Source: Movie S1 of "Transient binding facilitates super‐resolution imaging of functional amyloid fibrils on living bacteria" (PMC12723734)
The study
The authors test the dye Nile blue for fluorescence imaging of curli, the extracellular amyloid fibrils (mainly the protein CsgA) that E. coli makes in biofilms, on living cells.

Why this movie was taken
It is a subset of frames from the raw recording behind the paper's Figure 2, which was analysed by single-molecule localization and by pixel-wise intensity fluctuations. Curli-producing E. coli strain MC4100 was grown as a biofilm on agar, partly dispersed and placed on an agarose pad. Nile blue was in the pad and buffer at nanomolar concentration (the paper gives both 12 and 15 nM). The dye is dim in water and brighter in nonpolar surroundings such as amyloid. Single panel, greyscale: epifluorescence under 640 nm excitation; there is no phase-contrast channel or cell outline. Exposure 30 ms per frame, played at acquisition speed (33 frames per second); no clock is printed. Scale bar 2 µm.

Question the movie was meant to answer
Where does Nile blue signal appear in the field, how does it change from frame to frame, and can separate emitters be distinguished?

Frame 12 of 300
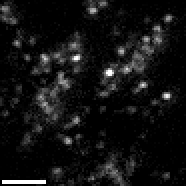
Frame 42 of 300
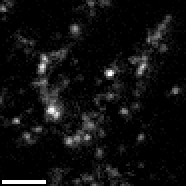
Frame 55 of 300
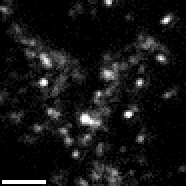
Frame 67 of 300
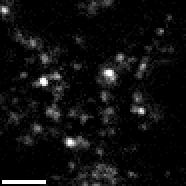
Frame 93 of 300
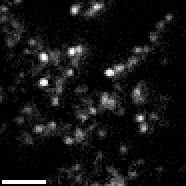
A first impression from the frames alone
Two kinds of site: long-held ones that seem not to refill, and a short-held one that refills repeatedly. The left emitter (49-162), its upper neighbour (1-130) and the central site (11-136) each shine for about 3.5-4 s. In the later sheets I find only emitters displaced by roughly 0.1-0.3 µm or more, not clear returns to the same points. The place below and right of centre is lit in frame 1, near 49-55, at 117-154, and again weakly near 163-164, all within about 0.1-0.2 µm. If rapid refilling sustained the long sites, they should resume after going dark. Their apparent silence favours one retained molecule ending by bleaching, or a site lost or damaged. This could separate the explanations that the notes leave open.

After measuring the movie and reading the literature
No clear two kinds of dye site
Two dye spots on bacterial curli shone for about four seconds and did not visibly return, but the spot said to refill is really two places 90 nm apart, and 29 of 40 testable long-lit places in the same movie were lit again at least once.

The reader proposed two kinds of curli site: three that hold dye for about four seconds and then stay empty, and one that is held briefly but refills. The test that this needs most, a valid refilling site for comparison, came out against it. Tests of cause (laser power, dye concentration) cannot be run on this movie.

I localized spots in all 300 frames; drift is at most 15 nm. Two of the three long-held sites, left and central, are as described: fixed to about 10 nm, lit about 120 frames, then no normal-threshold localization within 50 nm for the remaining 138 and 164 frames. Injected bright spots were recovered there in 34-37 of 40 frames, dim ones in only 17-20, so dim returns may be missed. The upper site is two emitters about 74 nm apart.

The refilling site is also two places, 90 nm apart. One returned once, after 46 frames; the other was itself a 35-frame stay followed by near-silence. A long-held spot at the right edge was relit at the same point about 210 frames later.

Counting all stays of 15 frames or more gives 54 distinct sites, 40 testable: 11 had no return, 29 at least one, and 17 a return of three frames or more; among six bright ones, two were silent. Silence is therefore a minority outcome for long-held sites, which goes against my first wording as well as the reader's. It is common, 48-61%, at places that flashed briefly nearby. Chance predicts only about one return frame at left and central, so their silence is not informative.

What a stay consists of is unsettled. Light falls within two or three frames, as for one dye, but ring pixels that barely clip show left rising from 35 to about 72 at one point and the right-edge spot passing through several levels. That fits several dyes, or one dye with bright and dim states. Fast refilling of an unchanged left or central site is unlikely; bleaching, unbinding, dark states and site loss are untested.

The paper already boxes the right-low region, plots its bursts and shows its spread of localizations. It reports long components and warns that linking broke long stays; its event rate is steady. Retained dyes and damaged sites are known from DNA imaging. What remains new is a recurrence count from one 9-s extract; Movie S2 cannot repeat it.

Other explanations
1. Two intrinsic site classes as the reader wrote: about 5%. Against: the refiller is two points; B was held 35 frames and then went quiet; R1 and 'top' were long-held and relit.
2. Retained dye ended by bleaching, unbinding or a long dark state: likely as a group, not separable here; bleaching alone about 35%.
3. Site lost or damaged: about 10%. For: known in DNA-PAINT (PMC6321339). Against: 29 of 40 long-stay sites relit; frame totals within 50 nm 1,091 before and 1,034 after long stays (overlapping entries, descriptive); Fig. S3 event rate stable for 5 min at 1 nM.
4. Two or more dyes at one spot, replaced in turn: about 25% for the bright stays. For: stepped ring levels. Against: both gone within 2-3 frames at left.
5. Non-dye contaminant or dye aggregate: about 10%; no control movie.
6. Drift, focus or splicing: below 2%.

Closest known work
PMC12723734 (source, opened) is nearest: same recording, relit boxed region, two-component times; left as new is only the per-site recurrence count (11 of 40 silent, 17 of 40 relit for 3 or more frames) in this 9-s extract.
PMC5687005 (opened, passages): YOYO-1 PAINT on DNA, dyes stay bound and are ended by power-dependent bleaching; differs in dye and target.
PMC6321339 (opened, passages): light-induced loss of DNA-PAINT sites; the site-loss rival with the controls missing here.
PMC11299178 (opened, passages): thioflavin T bound to alpha-synuclein fibrils blinks and enters recoverable dark states; another way to go dark without leaving.
Searches in checks found no such recurrence analysis for Nile blue on curli; open papers, titles and abstracts only.

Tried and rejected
Against the reader: two-class contrast at 50 nm. Against my own first reading: (i) silence is not the usual fate of long-stay sites, 11 of 40, although it is of nearby brief-event positions, 48-61%; in a 70-frame window 14 of 48 long stays and 60% of short events were silent, so long stays are more often relit; (ii) stepped ring levels at left and R1 weaken the one-dye account; (iii) dim returns are often missed at left and central. H1 and H2 may hold several dyes, so their relighting is not clean single-site refilling; returns within 50 nm cannot prove the same molecular site. The 150-500 nm annulus null is far exceeded at hotspots (totals 1,034 observed, 36 expected), so fibril clustering makes it a weak null. Core pixels saturate; only ring pixels were used for levels. The first localization run stopped at frame 240 and was completed in a check.

